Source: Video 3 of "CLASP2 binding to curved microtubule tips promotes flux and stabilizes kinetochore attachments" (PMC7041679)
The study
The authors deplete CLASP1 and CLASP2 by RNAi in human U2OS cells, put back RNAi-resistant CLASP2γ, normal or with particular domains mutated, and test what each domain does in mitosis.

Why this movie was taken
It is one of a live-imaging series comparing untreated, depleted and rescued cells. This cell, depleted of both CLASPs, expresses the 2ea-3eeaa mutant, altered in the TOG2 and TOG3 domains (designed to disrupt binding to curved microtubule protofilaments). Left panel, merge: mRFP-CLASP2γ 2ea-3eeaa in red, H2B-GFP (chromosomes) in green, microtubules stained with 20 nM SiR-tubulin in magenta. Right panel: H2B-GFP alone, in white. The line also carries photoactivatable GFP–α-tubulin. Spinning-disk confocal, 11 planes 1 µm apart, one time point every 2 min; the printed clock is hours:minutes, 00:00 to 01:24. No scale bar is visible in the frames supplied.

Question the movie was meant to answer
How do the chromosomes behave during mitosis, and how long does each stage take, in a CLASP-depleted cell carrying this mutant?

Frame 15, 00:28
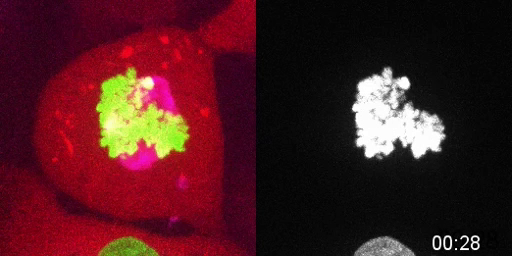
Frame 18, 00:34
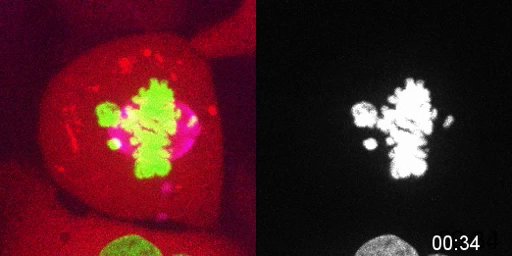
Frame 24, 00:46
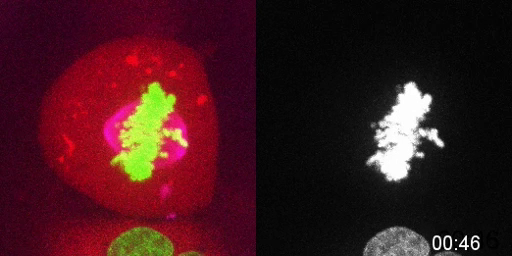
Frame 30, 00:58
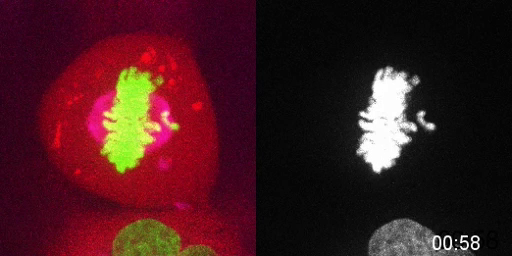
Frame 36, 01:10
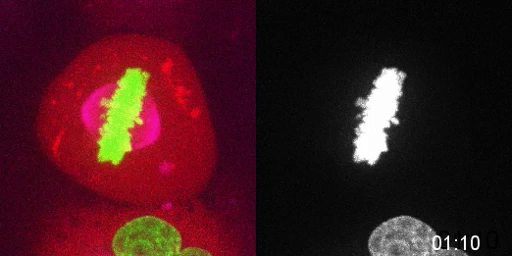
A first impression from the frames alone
The most persistent stray chromosome sits at the pole that never split. Seen: an H2B body lies near the unsplit pole from 00:28-00:36, and an outlier occupies that same side until 01:02-01:04. Chromosomes stranded beside the merging pole rejoin the plate by about 00:40. Inference: if it is one chromosome, it was polar for about 34 min, longer than the stall described in the notes, and the third aster is not a sufficient cause of the long delay. That would point to correction or end-on conversion failing at an ordinary pole, closer to a direct CLASP kinetochore defect.

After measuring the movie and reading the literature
Late stray chromosome has no traceable history
In one dividing cell with faulty CLASP2, a chromosome stayed near one spindle pole for about 22 minutes before lining up, but this movie cannot show whether it is the same body seen there in the preceding minutes.

The idea cannot be tested as stated: it needs one identity across 00:34-00:44, several split and unsplit poles, a cell of this mutant without a third aster, and a kinetochore label. The first test ends in a tie; the others cannot be run on these files.

A chromosome that stays beside a spindle pole has usually not been captured from both sides. The reader saw one beside the unsplit pole of a tripolar-then-bipolar spindle and inferred a single chromosome stranded for 34 min, so that the extra pole could not account for the delay.

The late half is solid, in this one cell. From 00:40 to 01:02 a rod-shaped chromosome lies just inside the right pole. It reaches the plate at 01:04 and anaphase is first seen at 01:12.

The earlier link is open. The body at 00:30 has two lobes, and several pieces are present at 00:32. From 00:32 to 00:36 a small, dim body has about half the later rod's area and summed brightness. At 00:38 two pieces form an arc touching the plate; from 00:40 to 00:44 a rod and a dot coexist, and the dot then reaches the plate. Size favours early body to dot. Brightness, and a bright plate tip at 00:36 that matches the bright piece, favour early body to rod. Path lengths are equal within error: 32.8 against 33.0 px, or 29.7 against 30.9 px after drift correction. So a body did join the plate, but the reader's refuting condition is neither met nor excluded.

The contrast between poles is smaller than claimed. Detached bodies remain on the split side until 00:52, about 10 min less than the other side. An outlier on the unsplit side would not clear the tripolar phase either: merging poles are linked to attachment errors that persist, and nothing seen here confines them to one side (inference).

Among five other movies, six cells and none of this mutant, 0 of 6 shows a similarly long outlier and 0 of 6 an obvious pole merge.

The source paper attributes the delay to slow congression and plots it; this cell is in Fig. 5A and among the slowest of its 32. Slow polar congression through slow end-on attachment is known for CENP-E loss. What is left is one late chromosome of unknown history. The z-stacks at 00:36-00:44, and tripolar-free cells of this mutant with a kinetochore marker, would decide it.

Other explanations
1. One chromosome polar for about 34 min (0.4). For: same side throughout, a path of equal length, brightness match at frame 20. Against: twofold size change, two bodies at 00:40-00:44, break-up of the early body at frames 16-17. A tilt or partial loss from the 11-plane range could explain the size change; this cannot be tested without the stacks.
2. Identity switch (0.5). For: size match of early body and dot, the coexisting bodies. Against: brightness match of early body to the piece that continues as the rod; path lengths tied.
3. Tripolar phase contributed to the late outlier (about 0.4, not exclusive). For: merging of extra poles is linked to attachment errors that persist (PMC2719800). Against: no attachment seen here, and no tripolar-free cell of this mutant to compare. An outlier on the unsplit side does not exclude it (inference).
4. Direct CLASP kinetochore defect at an ordinary pole (plausible, untested). For: 32 2ea-3eeaa cells are slow as a group. Against: no kinetochore or end-on marker; five other movies give no similarly long outlier despite three mutant rescues and one depleted cell.
5. Artefact for the rod (under 0.03): it lies over microtubules, moves coherently and joins the plate.

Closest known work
Nearest: PMC7041679 (source, opened in passages and Fig. 5). Same cell and same delayed congression; it gives population times but not which chromosome or side is last. What is left as new is only a 22-min outlier in one cell, without a mechanism.
PMC2719800 (opened in passages): extra poles merge before anaphase and wrong attachments remain. Same sequence; differs in cell type, in having no CLASP change, and in reporting merotelic errors.
PMC12540835 (opened in passages): with CENP-E perturbed, polar chromosomes are late because end-on attachments stabilise slowly; about 20% begin congressing within 30 min, all in controls. Same mechanism as the reader proposes; differs in protein and in having kinetochore labels.
PMC9101661 (review, opened in passages): polar chromosomes may align late.
PMC6359495 (abstract opening in search only): delayed alignment after Kid depletion.
Manning 2010, Maia 2012, Logarinho 2012: known only as cited by the source.

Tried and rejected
Shortest-path assignment over frames 19-21: a tie, so it does not support the identity switch I had favoured at 0.6; lowered to 0.5. My earlier hand-added totals are replaced by that calculation. Threshold segmentation alone fails at frames 20 and 24, where bodies touch other chromatin. Size favours a switch, brightness disfavours it; both are weakened by clipping and apparent projection. Drift correction (under 2 px per frame) does not break the tie. The count across movies is a rough control, since scale, display and construct differ. V10 has detached bodies in three successive prometaphase frames (14-16), shorter than here.

